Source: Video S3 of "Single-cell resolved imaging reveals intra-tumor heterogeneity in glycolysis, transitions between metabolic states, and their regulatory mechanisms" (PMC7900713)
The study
The authors use fluorescent biosensors in cultured breast cancer cells and mouse tumours to follow metabolic state cell by cell, and test what PI3K signalling, bromodomain proteins, actin regulators and cell density do to it.

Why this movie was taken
It is part of a scratch assay, in which free space is made in a confluent layer so that cells can migrate and move to lower density. Human MCF-7 cells stably expressing a glucose FRET biosensor were plated densely, grown for 24 h, scratched at the centre of the well and imaged by confocal microscopy every 5 min for 60 h. No drug is mentioned. Single panel; colour shows the FRET ratio (printed scale 0.1 to 3.0, blue low, red high); a higher ratio means more intracellular glucose. The printed clock runs 00:00 to 60:00, taken as hours:minutes. Scale bar 500 µm. The timing of the scratch relative to 00:00 and its position in the field are not stated, and no gap is obvious in the first frame.

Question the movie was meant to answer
Does intracellular glucose change after a confluent layer is scratched, and if so, where and when?

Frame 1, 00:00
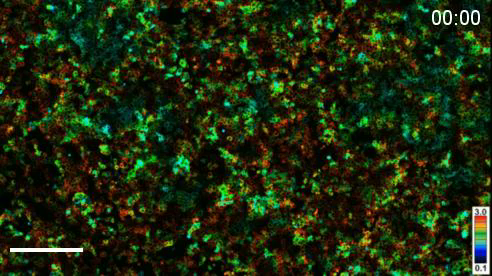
MCF-7 cells are epithelial breast cancer cells that hold together in cohesive sheets, and each cell here carries a sensor that reads its free glucose. That pool is a balance: GLUT transporters let glucose in down its gradient, hexokinase traps it as glucose-6-phosphate, and glycolysis and biosynthesis use it up. A higher ratio therefore means that supply has gained on phosphorylation; it does not by itself show faster glycolysis. The scratch asks whether free space shifts this balance. Cells at an edge lose neighbours, spread and crawl, and in other epithelia such changes alter PI3K, YAP and actin signalling, which can affect both uptake and use.

At the start the layer is a crowded, nearly continuous sheet with no recognisable wound edge, so any gap lies outside the field or has yet to appear. Glucose differs from cell to cell: small clusters at mid-scale ratios sit among cells near the top of the scale, and broader patches toward the upper left and the right side read lower. Clustering might reflect related cells or shared local conditions. Many high-ratio cells are dim, and weak sensor signal makes their ratio less certain. No front-to-interior glucose gradient is evident, so this mosaic is the baseline.

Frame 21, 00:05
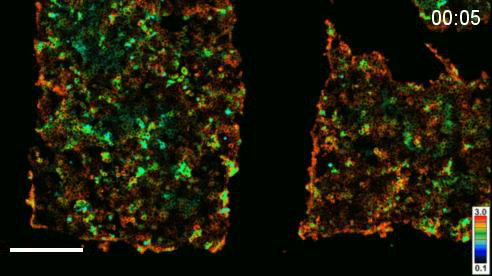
The scratch has now been made, stripping cells away in broad tracks, so 00:00 was the intact layer before wounding rather than a field lying away from the gap. Two islands face each other across roughly 0.5 mm of cleared space, and familiar clusters inside them have stayed in place, so the gaps come from cell removal, not retraction of the sheet.

Glucose readings have jumped across both islands, not only along the cuts. The right island rises most, its deep interior included, while the left rises less and keeps more of its mosaic. Many cells along the cut borders form a rim, about one to two cells wide, near the top of the scale, but the edges gain only slightly more than the interiors do. The rim is patchy: some clusters on the left island's edge remain mid-scale.

Minutes are too short for new transporter synthesis. In companion recordings, glucose-starved cells given glucose again take tens of minutes to refill, so faster entry alone is an unlikely cause of so quick a rise. Disturbed medium, temperature or focus after handling fits a field-wide jump better; reduced phosphorylation remains possible. Torn membranes or a folded, brighter edge could add the rim. Migration has not visibly begun, so it cannot explain it.

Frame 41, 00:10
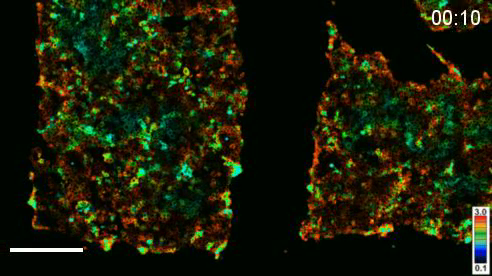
Glucose falls again in many cells within five minutes, so part of the post-scratch rise was transient. The right island's interior, which had read high, regains broad mid-to-low patches, while several mid-scale clusters in the left island shift lower without moving. Because cells far from any edge join in, a shared cause is likely: recovery from disturbed medium or temperature, with hexokinase again keeping pace with GLUT entry. A small focus change could also shift weak ratios.

The rim loses its uniformity too. High-ratio cells persist along much of the right island's gap-facing edge, but several edge clumps on both islands now read mid-scale. On the left island, some loose border strips have gathered into compact clumps, probably as poorly attached cells contract or curl after losing their anchorage. This weakens the early rim as evidence for a stable edge response. The gap has not measurably narrowed, so crawling still cannot explain these changes.

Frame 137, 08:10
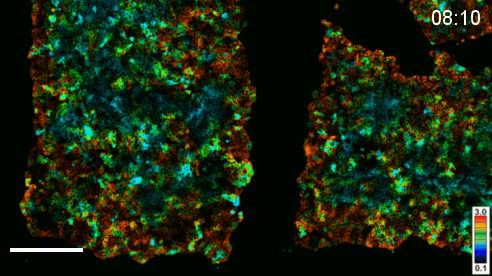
The islands are now spreading into the free space, and a glucose difference between border and core is emerging more slowly than the early flash. Both facing fronts advance as scalloped, cohesive sheets, narrowing the gap by roughly 100 µm or more in places, while recognisable interior clusters stay put. Border cells therefore probably do most of the crawling and spreading. The upright spur on the right island folds into a compact clump within about three hours, and the left island's edge clump later broadens, consistent with reattachment.

Glucose falls first in the interiors: low patches widen over the first four hours and largely persist. Many border cells stay near the top of the scale, forming an uneven band several cells deep, although some edge clumps remain mid-to-low. This partly restores the case for an edge response that I had weakened at 00:10. Hours allow GLUT trafficking or expression to change, perhaps through PI3K or YAP, but slower phosphorylation at the border, or greater consumption in the core, would fit equally well.

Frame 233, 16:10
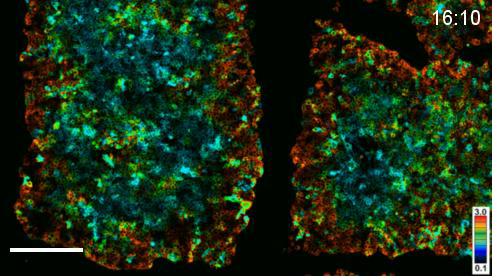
The border-core glucose split has become the islands' dominant pattern. In the left island, low-glucose patches merge into a broad core over these eight hours as formerly high cells inside its upper and lower margins fall. High-ratio cells remain in a border band some 200-300 µm deep in places, far beyond the leading row. Its inner limit lies among cells that were about 150-200 µm from the original cut. Lost contact at the free edge alone therefore cannot explain it; graded crowding or tension could, with crowded cells probably lowering GLUT-mediated uptake. In advancing MDCK sheets, cells enlarge near the front and area-corrected uptake of a glucose analogue rises most there [PMC7591531]. Faster consumption in the core remains possible, but depletion of the whole medium should not spare the border.

Both fronts advance steadily as cohesive sheets, narrowing the gap by roughly another 120 µm, so spreading and high glucose coexist. Persistent mid-to-low edge clumps show that border position does not fix a cell's state. At upper right, two fronts meet from about 12 h while many cells there stay high, so contact does not immediately reset glucose. Weak border signal still limits exact ratios.

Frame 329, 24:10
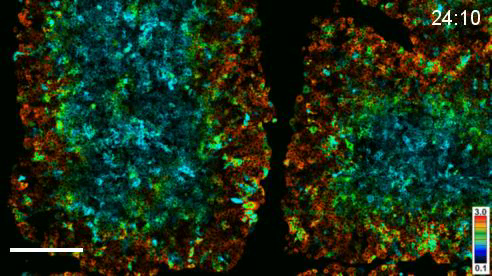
The two islands are sharpening into low-glucose cores within deep high-glucose borders. In the left island, the remaining mid-to-high cluster near the centre falls, leaving a nearly continuous low core. In the right island the low zone reorganises: cells to the right lose glucose within about two hours, while its gap-facing flank rises slightly towards mid-scale after briefly reading low. A lift across much of the right island near 21 h passes within about an hour, together with a brighter signal, so it is probably a focus shift.

The gap-facing bands reach roughly 300-450 µm deep in places, with a mid-scale belt before the core. They deepen because the fronts move outward; the band's inner limit barely moves and interior landmarks stay put. So the high state is carried outward by spreading border cells rather than recruiting core cells inward. Spread cells probably favour GLUT entry over phosphorylation, while poorer local supply or greater use in the core would also give a gradient. Core ratios now resemble those of glucose-starved cells in companion recordings, so free glucose there may be near the sensor's lower limit.

The main gap narrows by about 100 µm, to roughly 80 µm at its tightest. At the upper-right junction the wedge is zipping shut, yet many seam cells still read high. A further sheet rising from below has reached, or nearly reached, both islands' lower borders.

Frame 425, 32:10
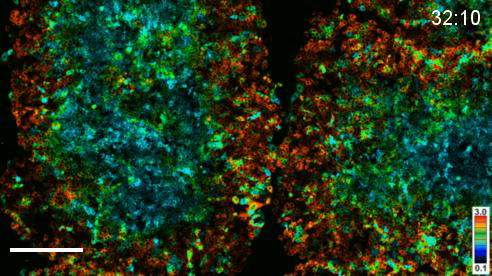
Cells behind the advancing fronts are raising their glucose, so the low state is being lost from parts of both islands. In the right island, cells on the core's gap-facing flank climb from low to mid-scale while nearby landmark clusters hold their places, and the low zone's border retreats about 300 µm from the gap. These cells are changing state rather than being replaced by migrating high-glucose cells. Decompression spreading inward from the front probably favours GLUT entry over phosphorylation, though falling consumption would look the same. Signal also brightens in these hours, so a focus or thickness change may add to it, but sensor drift alone should not spare the remaining low areas.

The left core also breaks up: mid-to-high clusters emerge in its upper half from about 27-28 h and persist, and its lower-left margin climbs from about 29-30 h. Their distance from the main gap argues for local variation too.

Contacts are multiplying. The sheet rising from below joins much of the right island's lower border between about 25 and 30 h, with mid-to-low cells scattered along that line. The two facing fronts first touch near mid-height at about 31 h, leaving wedges open above and below. Seam cells there still read high, but it is too soon to judge the effect of contact.

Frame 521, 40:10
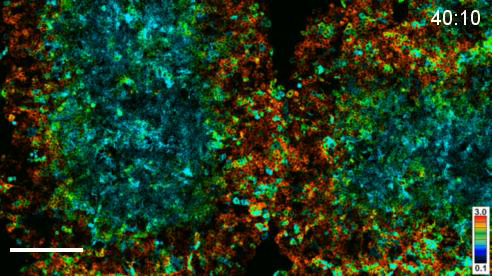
The islands are joining, while cells behind the fronts swing back to low glucose. From first contact, the seam zips both upward and downward to roughly 1 mm long, leaving wedges open above and below. Most cells along it still read high after up to nine hours of contact, now in one shared band, so rebuilt junctions alone do not quickly lower glucose. These seam cells are becoming brighter than their flanks, so they are probably packing together rather than staying thin. Beside the lower edge clumps, a small hole widens inside the left island instead of closing.

Older contacts look different. The lower junction, formed several hours earlier, now carries a string of mid-to-low cells, and the far end of the upper-right junction drifts lower. Time since contact may therefore matter.

The left core's mid-to-high clusters fall back by about 35-36 h without moving, and from about 36-37 h low patches re-expand several hundred micrometres across the right island's gap-facing flank. The decompression I inferred at 32:10 therefore did not progress steadily inward. Lost outward pull or proliferation may be crowding these cells again, lowering uptake; higher consumption or local depletion could do the same. The left core's early fall, far from the main seam, argues against contact there as the only trigger.

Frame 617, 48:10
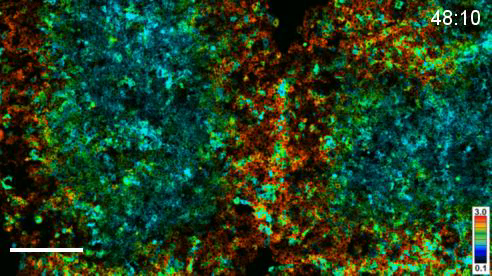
Cells are piling up where the fronts met, while glucose falls at the older junctions. From about 41-44 h, mid-to-low cells along the main seam stand out as a broken strip a few cells wide. The strip's average ratio hardly changes, but its signal brightens by about a third while most flanking cells do not, so compaction or thickening makes its cells more visible rather than contact clearly lowering their glucose. Some are old edge clumps caught between the fronts. The seam keeps zipping, adding roughly 200 µm upward and less downward, so the wedges shrink but stay open; the small hole beside the lower clumps persists.

The far end of the upper-right junction, where cells have been in contact for more than a day, turns mostly mid-to-low, and the lower junction falls slightly. Cells on the main band's core-facing margins also begin to fall in place, so both cores extend roughly 40 µm towards the seam, and the low zone deepens across the right island's gap-facing flank. Outer band cells stay high, so sensor drift or uniform medium depletion fits poorly. Slow recrowding after closure, lowering GLUT entry relative to phosphorylation, is a plausible cause; higher local consumption would look the same.

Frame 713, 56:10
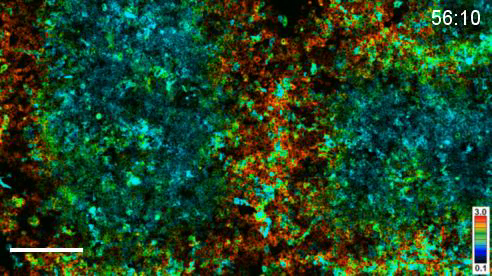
The joined sheet is still closing its wedges, but glucose now depends on where and how long cells have been in contact. The main seam zips upward by roughly another 150 µm and the lower wedge largely fills. Its low-to-mid strip does not extend along the newly joined stretch, whose cells stay near the top of the scale, and its middle stays broken, so fresh collision does not itself lower glucose; persistent pile-ups, including old edge clumps, probably account for much of the strip.

At the older upper-right junction, by contrast, the low-to-mid state spreads towards the main seam, and the lower junction also slips further down. High cells on the right core's seam-facing margin fall too, narrowing the central band slightly, and the left core's lower-left margin loses glucose. Renewed crowding may be trimming GLUT entry there, or consumption may be rising. The newly joined stretch and the outermost cells still visible on the left island's far margin remain high, which argues against sensor drift or medium-wide depletion. A small mid-scale cluster also emerges inside the right core from about 52-54 h, so neighbourhoods still vary.

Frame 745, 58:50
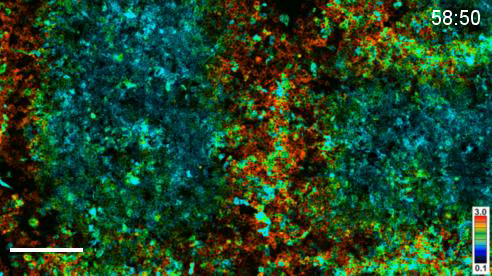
The joined sheet is settling into a slowly changing pattern: low-glucose cores persist on both sides of a high-glucose band that contact has not erased. The low-to-mid strip along the seam keeps the same breaks and clumps, supporting the view that it reflects local pile-ups. Closure is nearly at a standstill, with the upper wedge still open; the small hole beside the lower clumps is a break within the left island that has not healed.

The visible drift is at the cores' margins and older contacts. High cells between the seam and the right core's upper flank move towards mid-scale without moving, and the upper-right and lower junctions continue to gain mid-to-low cells. Recrowding behind the halted fronts probably lowers GLUT entry relative to phosphorylation, although higher consumption would look the same. Nearly 28 hours after first contact, the central high band still largely remains, so any return to the low state there lags well behind closure, while the earlier-joined margins are further along.

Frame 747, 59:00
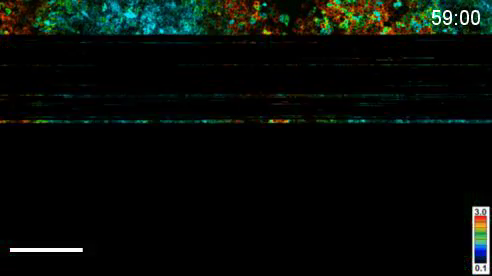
The cells give no sign of a real change here: the blank field is an interrupted scan, not cell death or loss of glucose. The signal stops along a straight line across both islands and the seam alike, whereas dying or detaching cells would leave ragged gaps and debris, and falling glucose would lower the sensor's ratio without abolishing its fluorescence.

In the narrow strip still recorded along the top, the joined sheet keeps its pattern, with cells at essentially the same ratios as ten minutes before. The left core stays low between its high-glucose margin and the high cells flanking the upper wedge, the wedge remains open, and mid-to-high cells persist across it. A few isolated scan lines lower down also cross low, high and low stretches in turn, so the central band is still there. This supports a slowly changing border-core difference where cells were recorded; the rest of the seam, the small hole and most of both cores cannot be judged at this moment.

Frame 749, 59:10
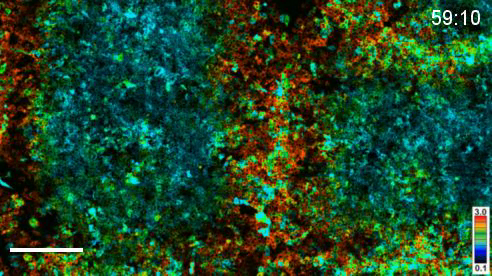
The joined sheet comes back intact, with the glucose pattern it had before the interrupted scan, so the blank field was indeed a recording failure. Both low-glucose cores, the high band between them and the broken low-to-mid strip along the seam are all in their earlier places, and the upper wedge and the small hole beside the lower clumps remain open. No new gaps mark lost cells, and there is no field-wide jump in glucose like the one just after the scratch.

Ten minutes is too short to judge the slow fall at the core margins, and small ratio differences across the interruption may reflect focus. What the cells do show is a stable spatial difference: GLUT entry and phosphorylation are probably near balance locally, but at different glucose levels in core and band. Nearly 28 hours after the fronts first touched, closure still has not restored one uniform state.

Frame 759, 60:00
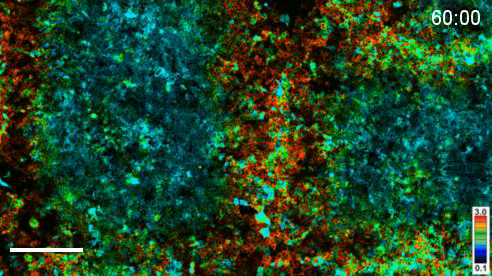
The joined sheet ends the recording without a visible change of state. Over these 50 minutes both cores stay low in glucose, the band between them stays mostly high, and the seam keeps the same broken low-to-mid strip. Its clumps hold their places, and the upper wedge and small hole remain open, so neither crawling nor glucose handling shifts clearly.

Across the movie, the cells' lasting response is regional and takes hours: cores fall while cells in broad bands near free space stay high. Those bands then decline unevenly. The oldest junction, at upper right, is mostly mid-to-low, the lower junction is falling, the main seam has declined only slightly, and its newest stretch is still high. Local crowding acting on GLUT entry probably contributes, but neither cell density nor glucose flux was measured, so differences in phosphorylation or local supply remain possible. About 29 hours after first contact the central high band persists, so closing the gap has not been enough to bring its cells down to the cores' level.

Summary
MCF-7 cells' free glucose reflects GLUT-mediated entry against hexokinase phosphorylation and onward use. In the intact layer (00:00), high- and mid-glucose cells form a mosaic. By 00:05, just after scratching, both islands read higher, slightly more so along the cuts; much of this fades from 00:10, suggesting a brief disturbance. The islands then spread as cohesive sheets. Glucose falls in their interiors over the first hours, and by 16-24 h low cores sit inside high borders several hundred micrometres deep. The borders deepen as the fronts advance, while their inner limits barely move. Some core cells reverse in place: glucose rises around 24-34 h in the right island's flank, the left core's upper half and its lower-left margin, then mostly falls again by 35-42 h. The sheets join at upper right from about 12 h, below from about 25 h, and across the main gap at about 31 h. After about 40 h the bands decline, most at the older junctions. At 60:00 a mostly high band still separates two low cores. Crowding probably lowers GLUT entry in the cores, but neither density nor flux was measured.

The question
Partly answered. Intracellular glucose does change after the scratch: briefly across both islands (00:05, fading from 00:10), then regionally over hours. The border-core difference is emerging at 08:10, dominant by 16:10 and still present at 60:00. It arises largely because cores fall, almost to the level of glucose-starved cells in companion recordings, while cells in broad bands near free space stay high. Future border cells were already somewhat higher than future core cells in the intact layer, so a lasting border rise above baseline is not shown. Without an unscratched control, the core's fall could simply reflect time in dense culture. Weak border signal limits exact ratios, and the movie cannot separate lower density from migration, lost contacts, local supply or altered consumption.

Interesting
1. Return to low glucose lags closure and roughly follows time since contact. The upper-right junction is mostly mid-to-low by 48 h and the lower one is falling; the main band still reads mostly high about 29 h after contact, and its newest stretch is the highest. Cells may need to recrowd before glucose falls. The order is clear, the cause uncertain, and position may contribute. Count nuclei and measure cell height alongside the ratio, and reseed closed layers at set densities.

2. Core cells reverse state together without moving. Clusters in both islands rise around 24-34 h, then fall, perhaps through changing tension, proliferation or local supply. I am fairly sure of the reversal, less so that it is metabolic, because brightness rises in the same hours. Add a glucose-insensitive control sensor, traction imaging and medium perfusion.

3. The main seam's low-to-mid strip brightens without a clear fall in its average ratio, and some of its cells are edge clumps that were already mid-to-low beside free space. Compact, piled-up cells may limit uptake, or stronger signal may make their ratios easier to see. Confidence is moderate. Use 3D imaging, and follow the ratio after blocking GLUTs to compare consumption between clumps and spread neighbours.

